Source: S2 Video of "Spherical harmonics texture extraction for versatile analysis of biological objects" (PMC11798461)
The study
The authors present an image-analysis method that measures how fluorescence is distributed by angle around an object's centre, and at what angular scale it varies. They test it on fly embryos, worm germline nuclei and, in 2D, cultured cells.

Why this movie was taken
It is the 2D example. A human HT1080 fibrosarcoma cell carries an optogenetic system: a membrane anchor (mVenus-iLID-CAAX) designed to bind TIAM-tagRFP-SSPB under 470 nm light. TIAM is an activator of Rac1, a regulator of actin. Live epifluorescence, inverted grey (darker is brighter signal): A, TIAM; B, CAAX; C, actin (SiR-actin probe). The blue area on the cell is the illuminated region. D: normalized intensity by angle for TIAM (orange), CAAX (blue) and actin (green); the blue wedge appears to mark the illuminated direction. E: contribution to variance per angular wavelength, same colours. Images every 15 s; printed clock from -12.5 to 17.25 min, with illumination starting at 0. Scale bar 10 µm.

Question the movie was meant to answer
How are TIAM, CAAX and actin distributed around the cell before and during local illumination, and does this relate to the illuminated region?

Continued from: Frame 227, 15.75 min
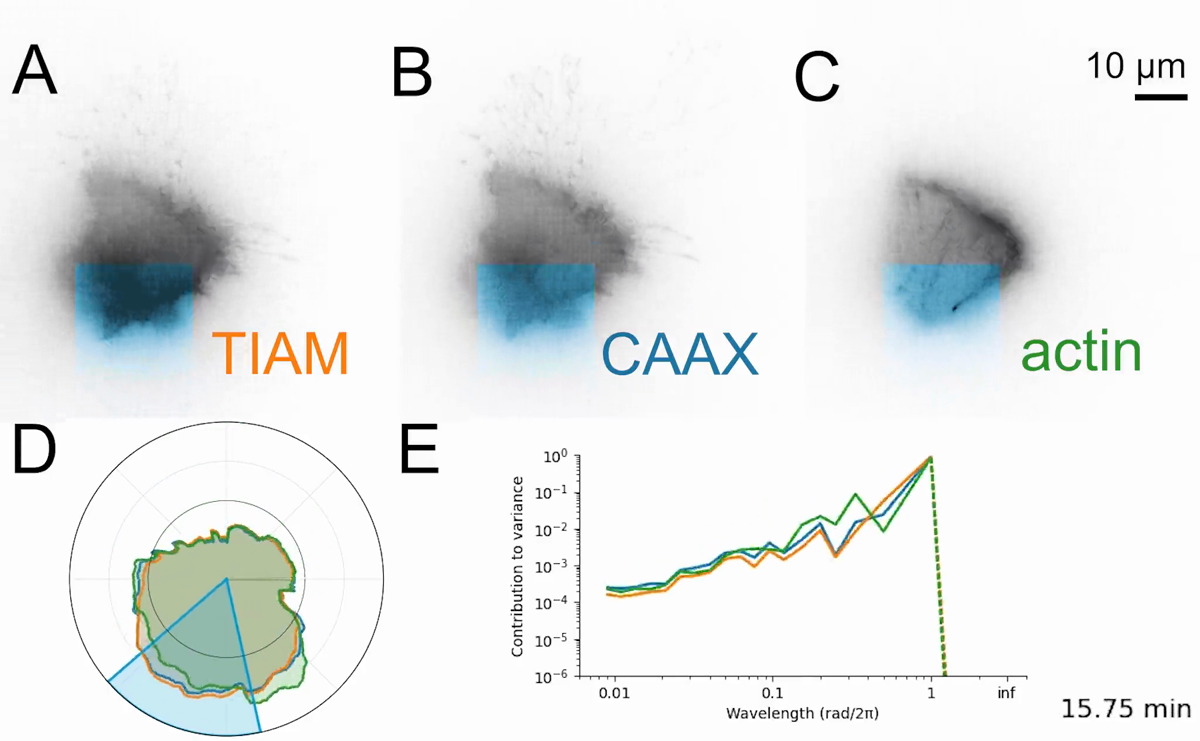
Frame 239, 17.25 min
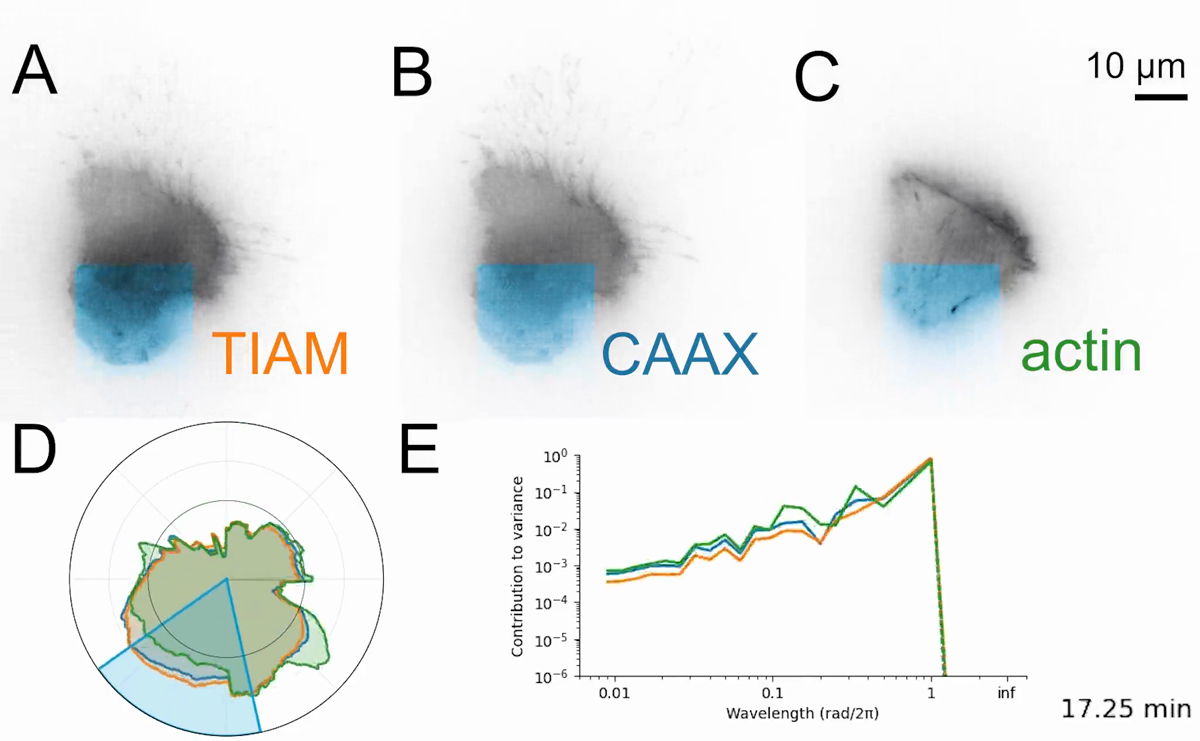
The cell now spreads toward the light, its clearest advance there since illumination began. A pointed projection from the lit margin at 16.25 min partly draws back at 16.5, and by 16.75 a smooth, rounded lobe fills the jagged edge, gaining about 4 µm in the last 45 s. Part of this regains ground that the margin had just lost. TIAM and CAAX pale as the lobe grows, fitting folded membrane and thick cytoplasm flattening into a thin sheet, probably a Rac1-driven lamellipodium.

Actin stays low in the lobe, its bright spot left behind the new edge. Sparse lamellipodial filaments may be too dim here for SiR-actin in a widefield view; pressure from contraction elsewhere could also help push the lobe out.

The unlit flank between the far margin and the tip goes on spreading too: spiky membrane bulges past a now-straight actin cable, and the tip's compact band loosens and frays. With the delay of over 15 min, this weakens a purely light-driven account.

TIAM and CAAX still favour the light, whereas actin dips there and rises to either side, ending the near-coincidence of profiles. Finer-scale variance rises in all three, consistent with the more irregular unlit outline.

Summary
In this HT1080 cell, blue light opens iLID on the membrane anchor so that it captures TIAM-SSPB. Membrane-bound TIAM should then activate Rac1, which in other cells drives branched actin and lamellipodia. From -12.5 to -1.25 min, without applied light, the cell was already reshaping: it gave up one corner, extended another and built actin cables along its concave edges. TIAM rose at the lit corner within one image interval of the printed zero, without CAAX, paled elsewhere, and had spread as a halo into unlit cytoplasm by 4.5 min. Thin sheets appeared on both sides of that corner from about 0.75 min but were nearly gone by 4 min. The far end began retracting within about the first minute and withdrew some 17 µm by 8 min; the tip and another corner gave way after about 7.5 min. The lit side held, ruffled and crept forward 2–3 µm by 12 min. Contractile tension probably drove the retraction, though myosin and adhesions were unlabelled. At about 13–14.5 min actin also lined the lit margin, then shifted to the unlit tip by 15.75. Between 16.5 and 17.25 min a rounded lobe advanced about 4 µm into the light, while an unlit flank also spread.

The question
Partly answered. Before light, CAAX was biased toward the ruffled side of the broad end, TIAM first toward the tapered end (-12.5) and then with CAAX (-5.0), and actin toward the cables on other sides. During light, TIAM clearly relates to the lit region: its lobe turns into the wedge (4.5, 12.0 min) and remains there, weaker, at 17.25. CAAX moved opposite to TIAM at the corner's tip during the first minute but takes the same direction by 4.5, perhaps through membrane thickness, with some bleed-through possible once TIAM is dense. Actin shows no sustained peak there: it is two-lobed and strongest away from the light at 4.5, gains weight beside the wedge by 12.0, peaks within it only around 13.75–14.5, when all three signals rise together, and dips within it at 17.25. One spontaneously moving cell, without a recruitment-deficient control, cannot establish cause.

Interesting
1. The largest shape change under light is retraction of unlit sides, starting at the far end within about a minute of light. Local Rac or TIAM1 activation elsewhere raises RhoA activity and myosin at the opposite side through membrane tension and mTORC2 (PMC13279283). Confidence that this applies here is low to moderate, because a corner also retracted before light. Test: RhoA and myosin reporters, ROCK or mTORC2 inhibition, and illumination without TIAM.

2. TIAM enrichment and protrusion are poorly matched: early sheets vanish while TIAM accumulates, the edge then gains little, and it spreads after 16 min as TIAM pales. Adhesion, tension or Rac1 feedback might limit growth, or the sheet might merely dilute the signal by thinning. The mismatch is fairly certain, although the lit core saturates the display from about 2.5 min; its cause is not. Test: a Rac1 biosensor with a volume marker, labelled adhesions, and Arp2/3 inhibition.

3. All three signals gather at the lit side at about 13–14.5 min, then at the unlit tip by 16 min. The cell body may be thickening first at one place and then at the other, with actin adding to it at each. Confidence is high for the shift, low for the mechanism, since focus also changed. Test: a volume marker, confocal or TIRF imaging, an independent membrane dye and single-label bleed-through controls.

